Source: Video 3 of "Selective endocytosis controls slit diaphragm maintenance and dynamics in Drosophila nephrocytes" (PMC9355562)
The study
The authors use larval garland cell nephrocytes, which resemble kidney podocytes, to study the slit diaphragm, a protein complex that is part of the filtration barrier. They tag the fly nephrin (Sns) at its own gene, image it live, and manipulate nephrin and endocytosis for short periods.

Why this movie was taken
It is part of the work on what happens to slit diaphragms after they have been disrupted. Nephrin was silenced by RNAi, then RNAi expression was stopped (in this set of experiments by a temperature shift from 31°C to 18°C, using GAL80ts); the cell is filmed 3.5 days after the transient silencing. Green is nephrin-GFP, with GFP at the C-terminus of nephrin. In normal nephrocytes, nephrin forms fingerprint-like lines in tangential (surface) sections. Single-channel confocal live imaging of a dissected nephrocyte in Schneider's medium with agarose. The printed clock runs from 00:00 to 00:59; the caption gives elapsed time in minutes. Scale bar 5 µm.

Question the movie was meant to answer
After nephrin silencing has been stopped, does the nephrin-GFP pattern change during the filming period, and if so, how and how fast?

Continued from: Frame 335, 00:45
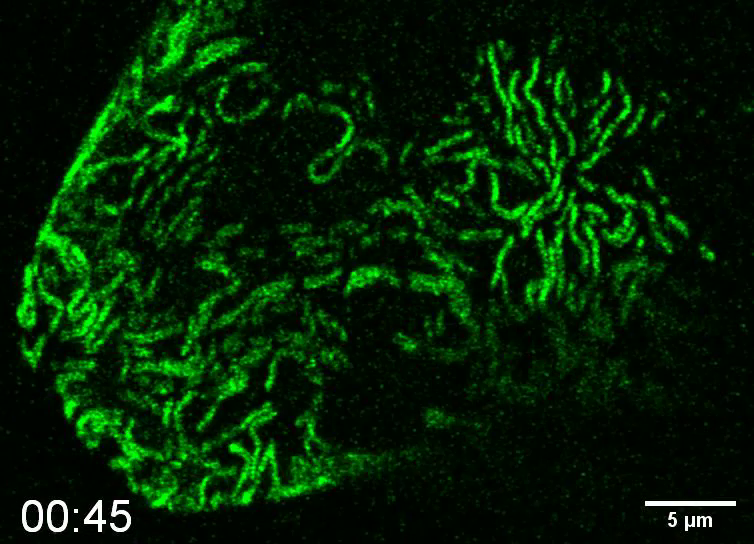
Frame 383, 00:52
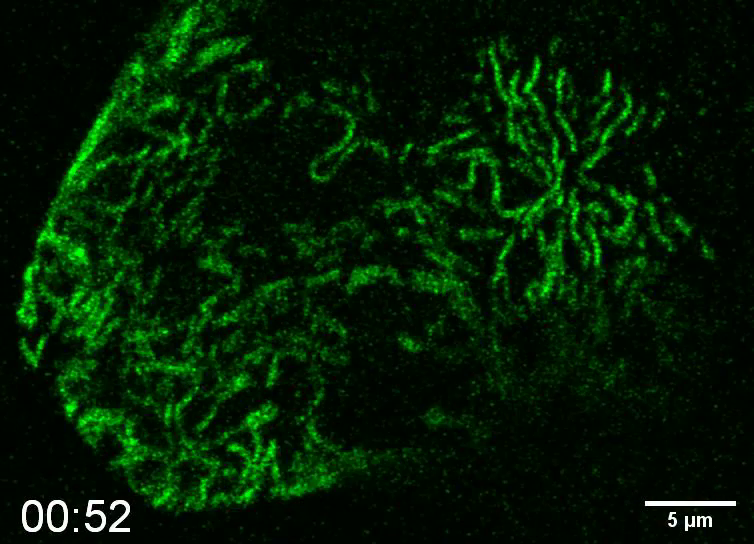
The nephrocyte keeps its slit diaphragm layout, so most nephrin lines have now visibly persisted for about 52 minutes. Nephrin-GFP is strong at 00:46, weakens by 00:48, partly recovers by 00:51 and drops again at 00:52, while the converging lines and marginal V stay on their tracks. Lines that return in the same shape were probably never dismantled. The recovery at 00:51 falls short of 00:46, which could reflect some bleaching or incomplete refocusing, and need not mean nephrin loss.

In the crowded lower region, a pair of short upright strands and the branched bundle beside the margin keep their positions through each fade. The curved line in that bundle stays short with its bright knob, so the earlier withdrawal of its tip has neither reversed nor gone further. Even poorly aligned diaphragms are therefore mostly held in place, probably by nephrin binding across each slit, which would make realignment slow.

The hooked line touches the short arch beside it, as it did at 00:00, so this is not a new link. The segmented line looks smoother mainly because the view is blurred.

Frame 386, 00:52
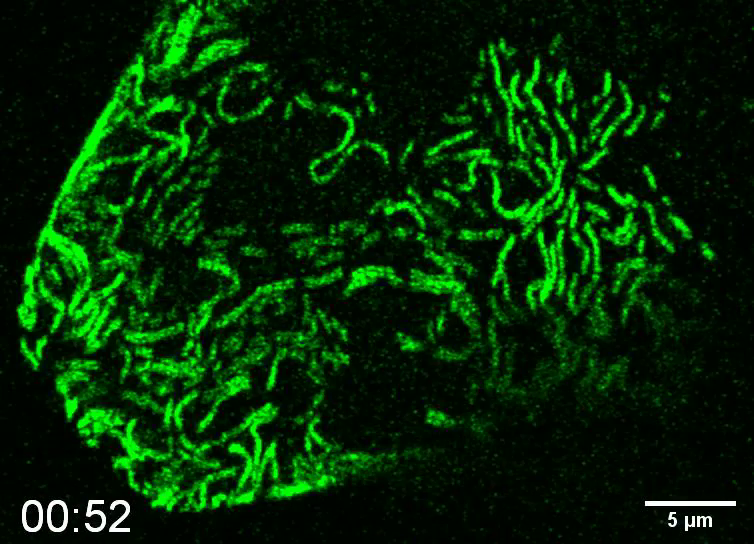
The nephrocyte's slit diaphragms stay on their tracks while nephrin-GFP brightens and sharpens across the cell within the same clock minute, so the fading just before was not nephrin loss. The signal is now the strongest of the movie so far, which also weakens bleaching as an explanation for the weaker signal at 00:51. In the crowded lower region, haze resolves into separate curved strands around the same pair of upright lines and the same branched bundle, and faint parallel strands reappear below the convergence point. Nephrin there was still assembled, just poorly resolved.

The hooked line meets the short arch beside it in this sharp view much as it did in the first minutes, so it is a standing contact between two lines and not a fresh join.

The segmented line again breaks into clear pieces and the ring stays open, so blur had bridged the former. No repair appears in either place.

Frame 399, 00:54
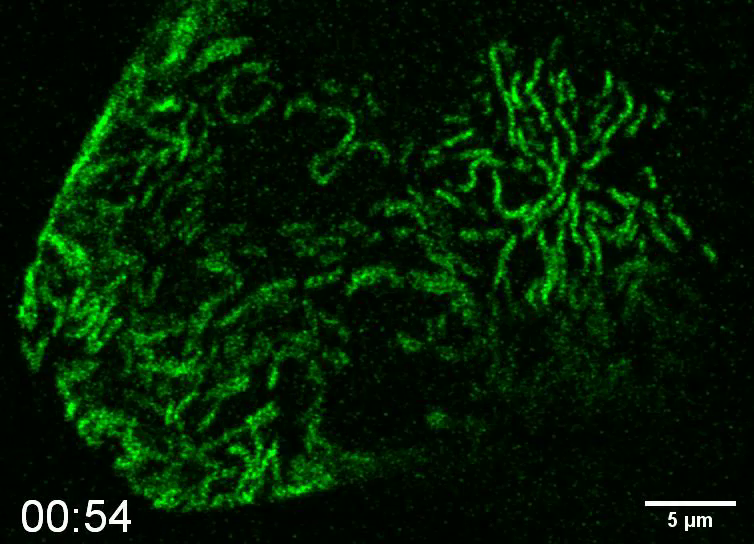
The nephrocyte keeps its slit diaphragms in place, so most nephrin lines have now visibly persisted for about 54 minutes. Nephrin-GFP is slightly weaker at 00:53 but still sharply resolved, then drops across the cell within the 00:54 minute. The converging lines stay crisp while strands on the crowded, curved side blur, and the upright pair and branched bundle there remain traceable. A focus or signal change fits this better than endocytosis, which should remove particular lines.

The hooked line still meets the short arch beside it through both the sharp views and this dim one, adding nothing to a contact already seen at 00:00.

The segmented line keeps its main gaps even in this blurred view, unlike in some earlier fades. Those stretches probably hold little nephrin and remain unrepaired, although tilted membrane is still possible.

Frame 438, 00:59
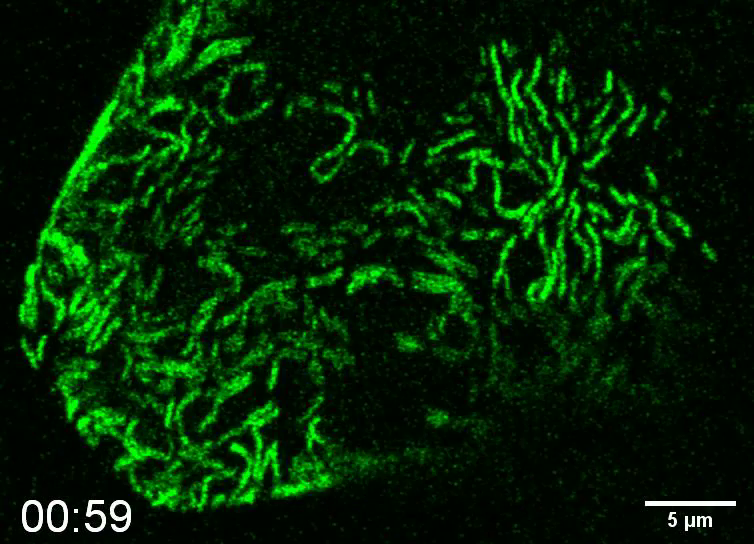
The recovering nephrocyte ends the hour with its overall slit diaphragm layout unchanged: most nephrin lines have visibly persisted for about 59 minutes. Nephrin-GFP regains strength and sharpness unevenly from 00:55 to 00:59, and the converging lines, parallel strands and branched bundle reappear on their old tracks, so the fade at 00:54 was not nephrin loss.

Two small rearrangements have outlasted these swings. The two lines at the outer side of the converging cluster that joined between 00:10 and 00:14 still form one continuous line, and the curved line in the branched bundle is still short and knobbed. The hooked line's contact with the arch beside it, and the curved line beside the upright pair, look as they did early on. The segmented line keeps its gaps and the ring stays open.

Nephrin is probably held by binding across the slit and membrane anchorage, with occasional exchange at free line ends, so repair of the whole layout probably takes hours to days. Individual molecules could still exchange within these stable lines, and a dissected cell may remodel less than one in the larva.

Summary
Garland nephrocytes filter hemolymph through slit diaphragms, in which nephrin and Kirre bridge the mouths of infolded membrane channels. Nephrin-GFP reports where nephrin sits, not whether the filter works. At 3.5 days after silencing was stopped, most detectable surface nephrin is in lines, but unevenly: long lines converge on a point in one region, and elsewhere they are short, curved, looped or segmented. Line length per surface area is roughly half that in the study's untreated cell. Shorter lines with normal molecular architecture are known after partial nephrin silencing (PMC12489029).

From 00:00 to 00:59 the converging lines, hooked line, marginal V and the strands behind it kept their shapes and neighbours. Nephrin-GFP repeatedly dimmed across the cell, as at 00:02, 00:27, 00:41 and 00:52, with fine detail lost more than overall signal, and lines returned on the same tracks. That is a focus change, not endocytosis and resynthesis. From about 00:06 the upper margin gained a band, and strands below the convergence point slowly became clearer, probably as curved surface entered the section.

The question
The nephrin pattern does not reorganise on a large scale during the hour, much as the untreated cell's pattern holds for 44 minutes. It does change at a few line ends. Between about 00:10 and 00:14, at the outer side of the converging cluster, a small nephrin spot left the end of a short rod and two neighbouring lines became one, which lasted to 00:59. From 00:34 to about 00:41 the free tip of a curved line near the lower margin drew back by about 0.4 µm and became a bright knob, and stayed so. The apparent link between the hooked line and the short arch is not an event, since it is present at 00:00.

So the layout is stable over an hour, with rare changes over minutes and a few tenths of a micrometre. Net repair is not shown: one join and one shortening, while the segmented line's gaps and the ring's opening remain. Single-plane imaging of one dissected cell gives no repair rate, and repair over hours to days is inference.

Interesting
1. Line ends, not line middles, are where nephrin moves: one end-to-end join and one tip withdrawal. Ends may lack binding partners on one side, or be sites of endocytosis, or the membrane furrow itself may shift. Confidence: moderate that both events are real, low on cause. Test: fast z-stacks with a membrane marker, counting joins and retractions in recovering and untreated cells, with endocytosis briefly blocked.

2. Dark areas and gaps beside nephrin lines stay unfilled for the hour. Lines may be unable to slide into open membrane, or new slits may need furrows and partners there; the membrane may also lie out of section. Converging lines need not be a centre of repair, since the untreated cell also has lines fanning from points. Confidence: moderate for persistence, low for real absence of nephrin. Test: image Kirre and membrane together in 3D, and photobleach single lines.

3. Around the central dark area, nephrin forms segments about 0.5 to 1.1 µm wide, against about 0.35 µm for a converging line, throughout the hour. These could be several closely packed diaphragms, clustered unassembled nephrin, or tilted membrane. Confidence: high for the width, low for its cause. Test: super-resolution imaging of nephrin and Kirre, with electron microscopy of the same region.

